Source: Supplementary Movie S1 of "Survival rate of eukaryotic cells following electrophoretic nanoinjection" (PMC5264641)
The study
The authors inject single cultured cells through very fine glass pipettes, using a voltage instead of pressure to drive charged molecules out of the tip. They follow the cells for about a day and compare pipettes of 100 nm and 500 nm tip diameter.

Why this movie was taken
It is the full time-lapse behind Figure 2, showing living U2OS cells (human bone osteosarcoma) after injection with dextran labelled with Alexa Fluor 647 (DAF). It is a single panel overlaying whitelight (grey) and wide-field fluorescence (red). DAF does not cross an intact cell membrane and binds no specific target inside the cell; grey cells show no visible dye. The cells were kept at 37 °C in 5% CO2 and imaged with a 20x air objective. The printed clock runs from -370 to 100 min, about 10 min per frame over 48 frames (the paper states 20 min for Figure 2). What time zero marks, and which pipette size was used here, are not stated. Scale bar 25 µm.

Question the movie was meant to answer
How do injected cells look and behave over the hours filmed?

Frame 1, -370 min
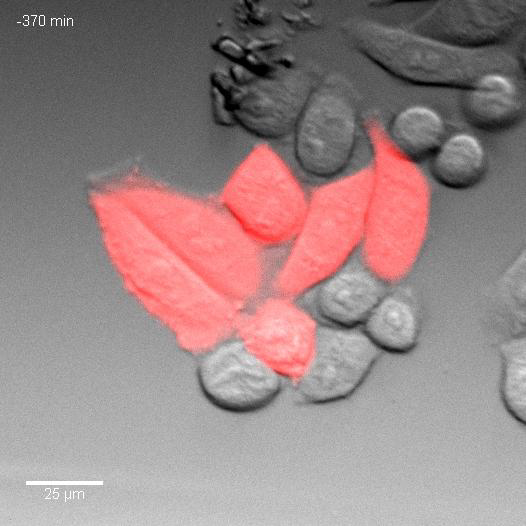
These are U2OS cells, an adherent osteosarcoma line that normally pulls itself flat through focal adhesions and actin, crawls, and rounds up to divide. Six cells in this cluster carry DAF, a dextran that cannot cross an intact membrane, so each either received it through a pipette puncture or inherited it from a punctured parent that divided before filming; both are called injected cells here. The puncture has to reseal quickly: in other cells, calcium entering through a wound triggers vesicle fusion and membrane repair within seconds to minutes. The experiment asks whether cells that survive this go on to behave normally, with the unlabelled neighbours as built-in controls and the trapped dye as both a lineage mark and a leak test.

At this point the injected cells appear sealed and attached. DAF fills each cell body and fades out only in the thinnest margin of the broad cell, where there is little cytoplasm, while touching neighbours show none, as expected if the dextran is too large for gap junctions and is not leaking out in quantity. Four injected cells are elongated and spread, two lying closely side by side with thin protrusions at one end; the other two are more compact. Compactness alone does not indicate injury, because several unlabelled cells are also round, whether from mitosis, weak attachment or poor health. Most of the labelled area sits at the ceiling of the display, so this overlay cannot show whether dye has entered the nuclei or reveal a small loss, and one frame cannot establish viability.

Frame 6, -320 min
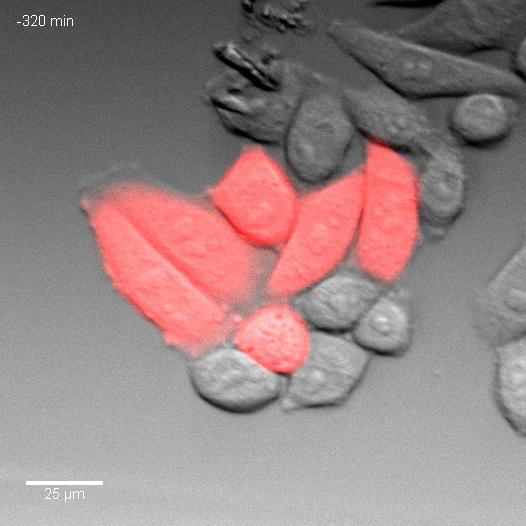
Two uninjected cells are rebuilding their adhesions and flattening, most likely as daughters of a division that ended just before filming. They began as an equal-sized round pair, started spreading within the first 10 minutes, and are now elongated with nuclear detail visible. They stay linked by a narrow junction, possibly a midbody bridge. So their earlier roundness probably reflected mitotic exit rather than poor health. In dividing cells generally, falling Cdk1 activity lets cortical tension relax and focal adhesions re-form.

The injected cell beside them withdrew its thin protrusion early, as the nearer daughter spread into that space; contact may have prompted this, but the timing alone cannot prove it.

The lowest injected cell pulled in its pointed end and rounded up over about 50 minutes, its surface becoming pitted. It could be entering mitosis or becoming stressed and vacuolated; its retained DAF argues against gross membrane rupture. The other injected cells hold their shape and dye, and no neighbour has visibly gained any.

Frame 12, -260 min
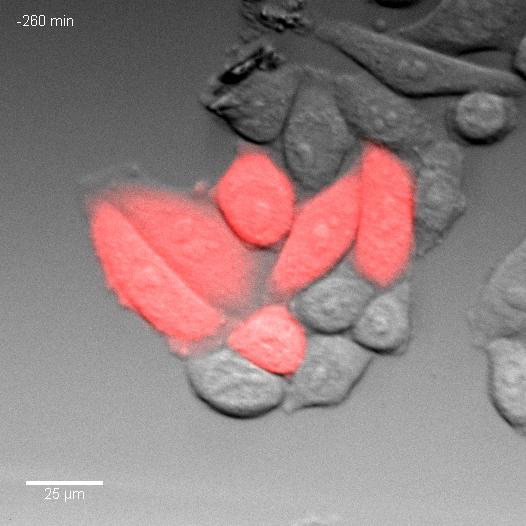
The lowest injected cell has reversed its rounding without dividing, which argues against the earlier suggestion of mitotic entry. By about -290 min it regained an angular outline, and it now has a blunt point toward the elongated pair, a smoother surface and its DAF. A temporary loss of adhesion or a recoverable stress fits better; re-spreading requires working actin and adhesions.

Other injected cells are gradually pulling in their margins. The uppermost loses its side corner and becomes oval, and the outer elongated cell shortens at its lower end, each leaving a small dye-bearing remnant, probably tethered membrane or a retraction tail. Actomyosin contraction beating weakened adhesion would explain this, whether from ordinary motility, early mitotic rounding or mild stress. A nucleolus-like spot still visible in the upper cell suggests it has not reached full mitosis.

The uninjected daughter beside the rightmost injected cell keeps flattening, with a broader, thin margin. Neighbours remain free of visible dye, so there is still no sign of gross leakage.

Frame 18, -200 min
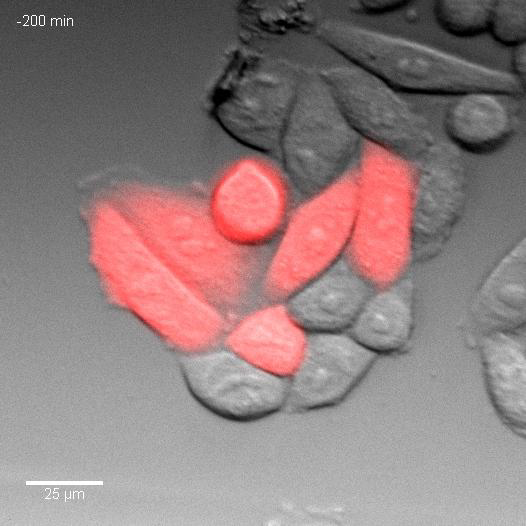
The uppermost injected cell has probably entered mitosis. It stayed an attached oval, with a nucleolus-like spot, until about -210 min, then became a smooth, nearly circular cell within one 10-minute step, and the spot is no longer evident. In mitosis generally, Cdk1 activity dismantles focal adhesions and nucleoli while RhoA-driven cortical actomyosin and osmotic pressure round the cell up. The slow retraction noted earlier would then have been its lead-in. Detachment during early death could also round a cell, but this one shows no blebbing and keeps its DAF; its stronger edge signal probably reflects greater thickness, not more dye. Only separation into two labelled daughters would settle it.

At the upper edge of the field, an uninjected cell rounded by about -230 min and now appears as two adjacent round bodies, probably a division and a useful comparison.

The outer elongated cell has re-extended its lower end over its earlier remnant, so that retraction was reversible. Neighbours still show no visible dye.

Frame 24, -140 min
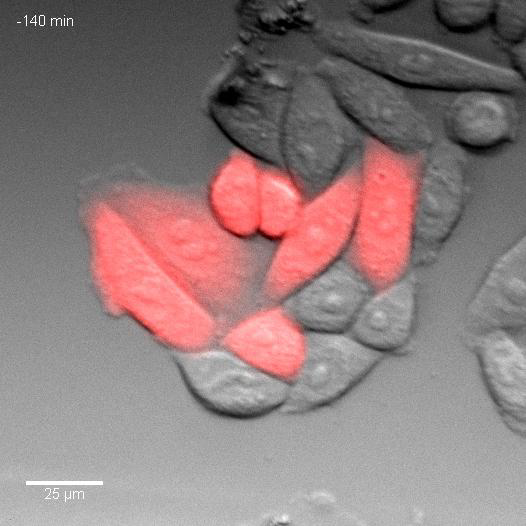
The uppermost injected cell has divided, confirming the mitosis proposed earlier. At about -190 min a straight bar crosses the round cell, almost certainly chromosomes aligned at metaphase. By -180 min the bar has swung round by several tens of degrees, so the spindle turned inside the cell before anaphase; in other cells, cortical dynein pulling on astral microtubules makes such turns (PMC7521479). By -170 min the cell has elongated and indented at its middle, roughly along the line of the turned bar, and by -160 min it is two round bodies. Visible rounding to furrowing took 30 to 40 minutes, ordinary timing for cultured human cells. In dividing cells generally, the anaphase spindle directs RhoA to the equator, where an actomyosin ring contracts.

Both daughters carry DAF, as expected for a freely diffusing dye shared out with the cytoplasm. By -140 min they have pressed together along a flat interface and lengthened slightly, an early step toward re-spreading; final abscission cannot be seen. This cell therefore kept a working spindle, checkpoint and cortex after injection. The broad cell beside the outer one begins to look fainter while its footprint stays as large or larger, which thinning would explain, although bleaching or slow loss of dye could contribute. The other injected cells stay labelled and keep their general shape, and neighbours show none.

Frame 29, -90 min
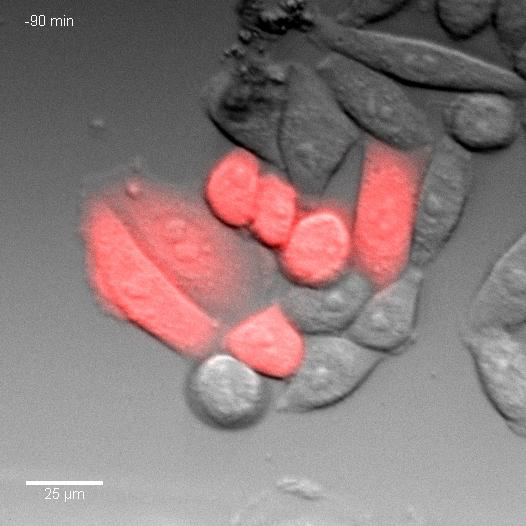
A second injected cell is probably entering mitosis. The spindle-shaped cell beside the new daughters stays elongated until -110 min, then pulls in both tips to a lemon shape by -100 min and a near-circle by -90 min, vacating the space between its neighbours. Its nucleolus-like spot is no longer evident, it keeps its DAF, and it shows no obvious blebbing, so mitotic rounding fits better than dying detachment. An uninjected cell at the lower edge of the cluster rounded similarly between -120 and -110 min, so this behaviour is not peculiar to injected cells. Neither has divided yet.

The labelled daughters have not continued the re-spreading suggested earlier: about 70 minutes after cleavage they remain compact, with a narrower contact. The uninjected pair flattened faster, but crowding could explain this as well as an injection effect. A small DAF-bearing body persists from about -120 min at the broad, faint cell's margin, probably a bleb or shed fragment; that cell otherwise stays spread and labelled.

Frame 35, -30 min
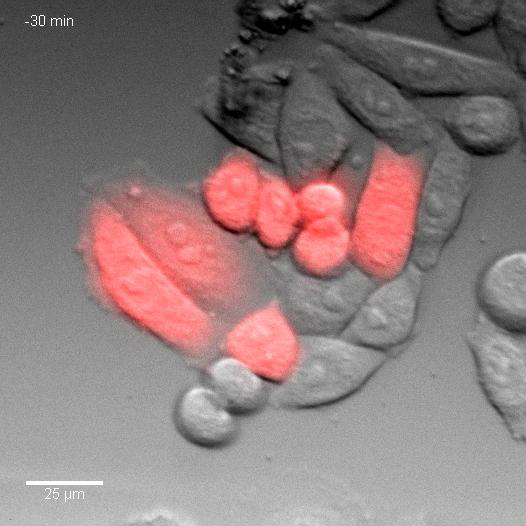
The second injected cell has divided, confirming the mitosis proposed earlier. It stays round through -40 min, with a faint, roughly transverse bar around -60 to -50 min that is probably the metaphase plate. By -30 min a deep furrow separates two DAF-bearing lobes stacked across that bar, as expected when the actomyosin ring closes between separating chromosome sets. The uninjected round cell below the cluster cleaves within the same 10 minutes, having rounded some 20 minutes earlier, so this injected cell shows no mitotic delay beside it. Another uninjected cell at the right edge rounds up by -40 to -30 min.

The first injected daughters remain compact, but both show nucleolus-like spots, suggesting that nuclei have re-formed and that only spreading lags.

The rightmost injected cell draws in its upper corner and lower tip between -40 and -30 min, and its nucleolus-like spot becomes indistinct. This may be early mitotic entry, though ordinary retraction remains possible. DAF stays confined to the injected cells and their daughters.

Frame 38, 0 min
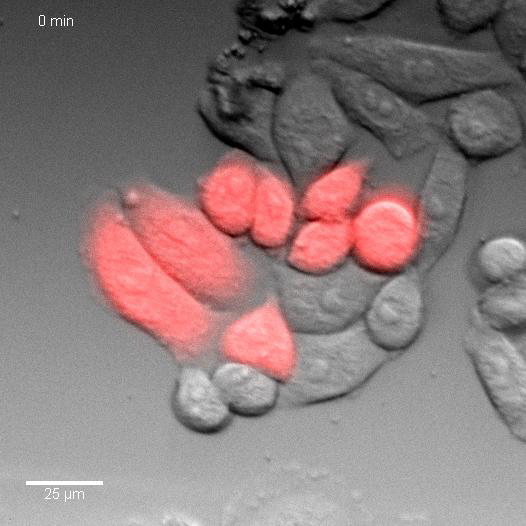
The rightmost injected cell is now probably in mitosis, supporting the earlier suggestion. It shortens to an oval by -20 min and becomes nearly circular by -10 min, keeping its DAF without obvious blebbing. A faint transverse bar at -10 and 0 min is probably its metaphase plate.

The second injected cell's daughters are already re-spreading: by 0 min the upper one extends a point toward the space its rounding neighbour vacated, and the lower one becomes angular. Injection therefore does not inevitably block post-mitotic spreading; available room may help explain why the first daughters still lag. The uninjected round cell at the right edge divides between -10 and 0 min.

The broad, faint injected cell abruptly draws in its thin margin over that same step and loses its distinct nucleolus-like spots. Its DAF signal strengthens, probably because the cell thickens rather than gains dye. Early mitotic entry is possible, but contraction alone cannot establish it. Neighbours remain free of visible DAF.

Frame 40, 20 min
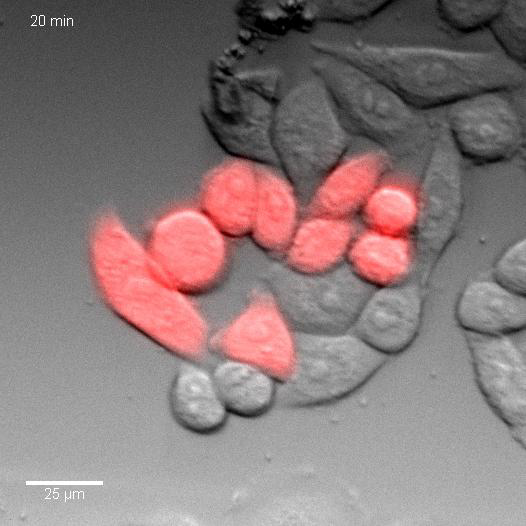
The rightmost injected cell has divided, the third to do so, which confirms its mitosis. It is still a single circle at 10 min and two DAF-bearing daughters by 20 min, about 30 minutes after becoming round. The cleft runs roughly parallel to its earlier bar, as expected when the ring closes midway between separating chromosome sets. A bar in the lower daughter is probably its still-condensed chromosomes.

The broad, faint injected cell is now probably in mitosis, strengthening the earlier suggestion: it becomes a smooth oval by 10 min and nearly circular by 20 min, without obvious blebbing. Its elongated partner narrows and draws in both ends, but that could be ordinary retraction.

The second injected cell's upper daughter keeps elongating into free space. The uninjected pair below the cluster stays compact about 50 minutes after cleavage, while the pair at the right edge flattens within 20 minutes. Spreading speed therefore varies without injection, weakening the case that the first labelled daughters lag because of it.

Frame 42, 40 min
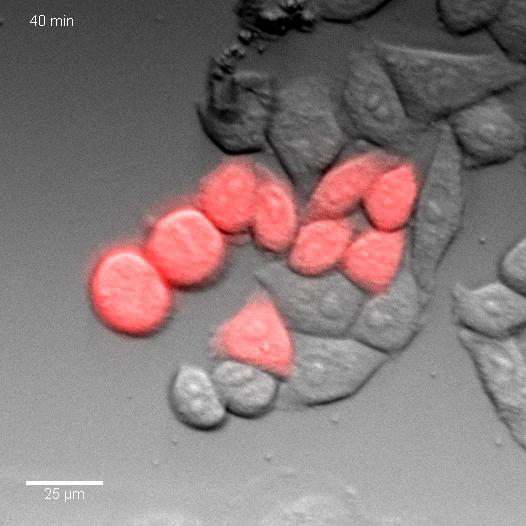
The outer elongated cell is now probably in mitosis, so its narrowing at 20 min was most likely mitotic retraction. It pulls in both ends to a lemon shape by 30 min and becomes nearly circular by 40 min, keeping its DAF without obvious blebbing. Its partner stays round, and a faint diagonal bar at 40 min may be its metaphase plate; neither has furrowed. The two rounded only about 20 minutes apart, so they could be sisters with similar cell-cycle timing, though their shared origin was not filmed.

The third injected cell's daughters leave mitosis quickly. Both are no longer round by 30 min, and by 40 min each has a tapered corner; the bar in the lower one has gone, consistent with chromosomes decondensing. This early spreading resembles that of the uninjected right-edge daughters.

Three of the six injected cells have now divided and two more appear mitotic. The lowest stays angular with a clear nucleolus-like spot, still in interphase. Neighbours show no visible DAF.

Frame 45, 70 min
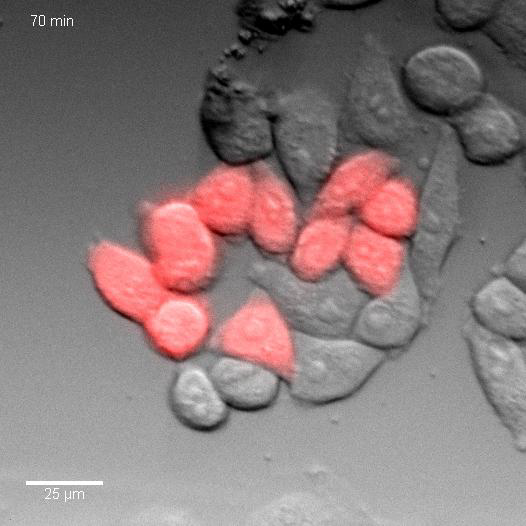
The outer injected cell has divided, the fourth to do so. It is still circular at 50 min but two DAF-bearing daughters by 60 min, within about 20 minutes of full rounding. The daughters overlap at first and one is out of focus, so the division axis was probably tilted out of the dish plane. By 70 min one daughter has elongated while its sister stays round, so sisters sharing the same injection history can re-spread at different rates.

The broad, faint injected cell stays round through 60 min, then elongates by 70 min, with a slight waist and an uneven lower end. This is probably anaphase elongation with small polar blebs, which often accompany normal division, but mitotic exit without cleavage is still possible. It rounded first yet is dividing later than its partner, so their mitoses differ in length.

An uninjected spread cell above retracts between 50 and 70 min, probably entering mitosis. The lowest injected cell remains in interphase, and DAF stays confined to the injected lineages.

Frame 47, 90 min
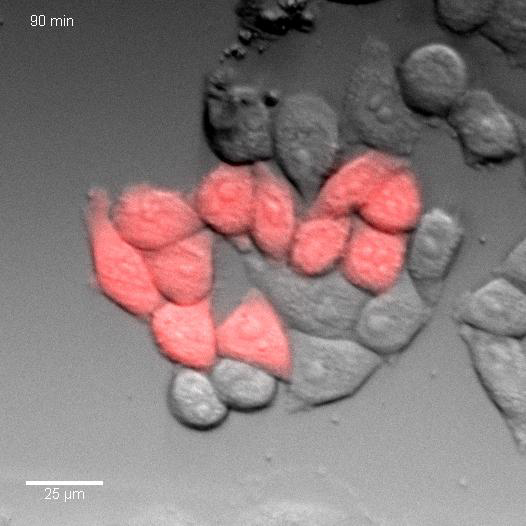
The broad, faint injected cell has divided, the fifth of six, so its elongation at 70 min was anaphase rather than failed cytokinesis. A furrow separates two DAF-bearing daughters by 80 min, roughly an hour after rounding against about 20 minutes in its partner; the longer mitosis still ended in cleavage into two similar-sized cells. By 90 min both are re-spreading: the upper tapers toward the first labelled daughters and the lower becomes angular. Their DAF signal looks weaker as they flatten, probably because they are thinner rather than leaking.

The outer cell's round daughter becomes angular by 80 min, so its lag was brief, while its sister sends a narrow process along the free edge.

The uninjected elongated cell beside the rightmost daughters abruptly withdraws its upper half between 80 and 90 min. It still shows a nucleolus-like spot, so detachment of a tail or early mitotic retraction both fit.

The lowest injected cell alone remains undivided, spread and apparently in interphase. The eleven labelled cells match five divisions without visible loss.

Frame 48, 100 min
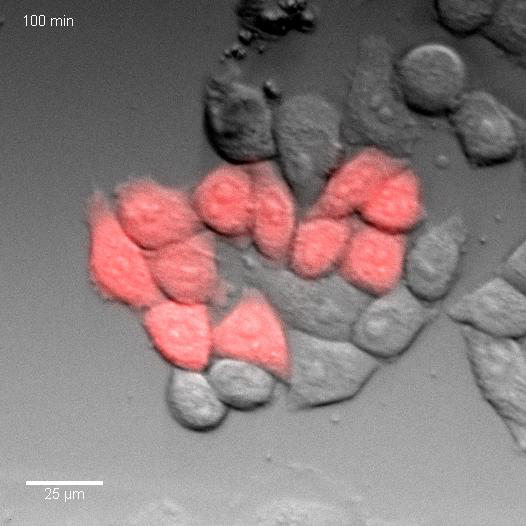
The youngest injected daughters are settling back into interphase adhesion. The broad cell's lower daughter sends a thin, DAF-bearing protrusion into the gap beside the lowest injected cell, and its sister's free edge becomes thin and ruffled, probably through actin-driven spreading. Nucleolus-like spots in the upper sister and both daughters of the outer cell suggest that nuclei are re-forming.

The uninjected cell beside the rightmost daughters has not regained its length: it was about 57 µm long at 80 min and is now an oval of about 27 µm, having drawn in its lower tail as well. It keeps a nucleolus-like spot and has put out a small ruffled tip, which favours motility, but early mitotic retraction is still possible.

Five of six injected cells divided within 470 minutes, and all eleven labelled cells remain attached, with no visible DAF in neighbours. Overall DAF signal is roughly a fifth lower than at the start, and probably more because the early display was saturated; bleaching is the likeliest cause, but slow loss of dye cannot be excluded. The sixth cell stays in interphase with a clear nucleolus-like spot, its footprint about a fifth smaller than at -40 min, which need not mean arrest: U2OS cycles generally last about a day or longer. Such clustered divisions may reflect related cells with similar timing. The movie shows that injection can be compatible with division and re-spreading, but not long-term survival or the effect of pipette size.

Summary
Injected U2OS cells held DAF well enough to stay labelled throughout, implying resealed membranes, and kept using the actin, adhesions and spindle that drive spreading and division. Six labelled cells were attached at -370 min. The lowest rounded by about -320 min and re-spread by -290 min without dividing. The other five rounded in turn, as mitotic cells do when cortical tension rises and adhesions loosen, and each cleaved into two DAF-bearing daughters: the uppermost at about -160 min, its spindle-shaped neighbour at -30, the rightmost by 20, the outer elongated cell by 60 and the broad, faint cell by 80. Probable metaphase plates appeared in several before furrowing, and the uppermost cell's turned inside it between -190 and -180 min. Daughters then re-spread at different speeds, some within 20 minutes, while the first pair stayed compact for hours. Uninjected neighbours also divided and flattened. By 100 min eleven labelled cells remained attached, matching five divisions and one undivided cell, and no neighbour had gained visible dye. Total DAF signal fell by roughly a fifth, probably through bleaching, though slow loss cannot be excluded.

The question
The movie answers the question partly. For these six cells over 470 minutes the answer is clear: none visibly died or emptied of dye, five divided, and all but the lowest therefore passed through mitosis. The mitotic cell at -200 min, the cleaving cell at -30, the two round cells at 40 and the eleven labelled cells at 100 show this best. Uninjected cells behaved similarly in the same field. DAF is a coarse leak test here: most of the labelled area starts at the display ceiling, so a sudden emptying would show but a small leak would not. The movie cannot give a survival rate, because cells lost before filming are unseen and six neighbouring cells are too few; a later paper quotes 92% survival with normal proliferation for tips of about 100 nm (PMC6445100). Dye was already inside at -370 min, so zero is not their injection time, some labelled cells may have inherited dye from an injected parent, and early recovery, day-long survival and pipette size remain untested.

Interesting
Four labelled divisions fell between -30 and 80 min, alongside uninjected divisions near -30 and 0. Related cells with inherited cycle timing could explain this, as could recovery from a shared delay. I am confident of the clustering, not its cause. Tracking lineages from plating, with mock-injected controls and a FUCCI cell-cycle reporter, would separate these.

The adjacent outer and broad cells took roughly 20 and 60 minutes from full rounding to cleavage. Slower chromosome alignment may have prolonged checkpoint signalling in the broad cell. The difference is moderately certain given 10-minute sampling; the mechanism is a guess. Imaging H2B and tubulin every minute, including uninjected cells and low-light controls, would test it.

The only injected cell seen to round reversibly was also the only one not to divide. Stress may have delayed its cycle through p53 and p21, but one cell could easily be coincidence. Live p21 and CDK2 reporters, followed for several days, would distinguish delay, arrest and ordinary G1.

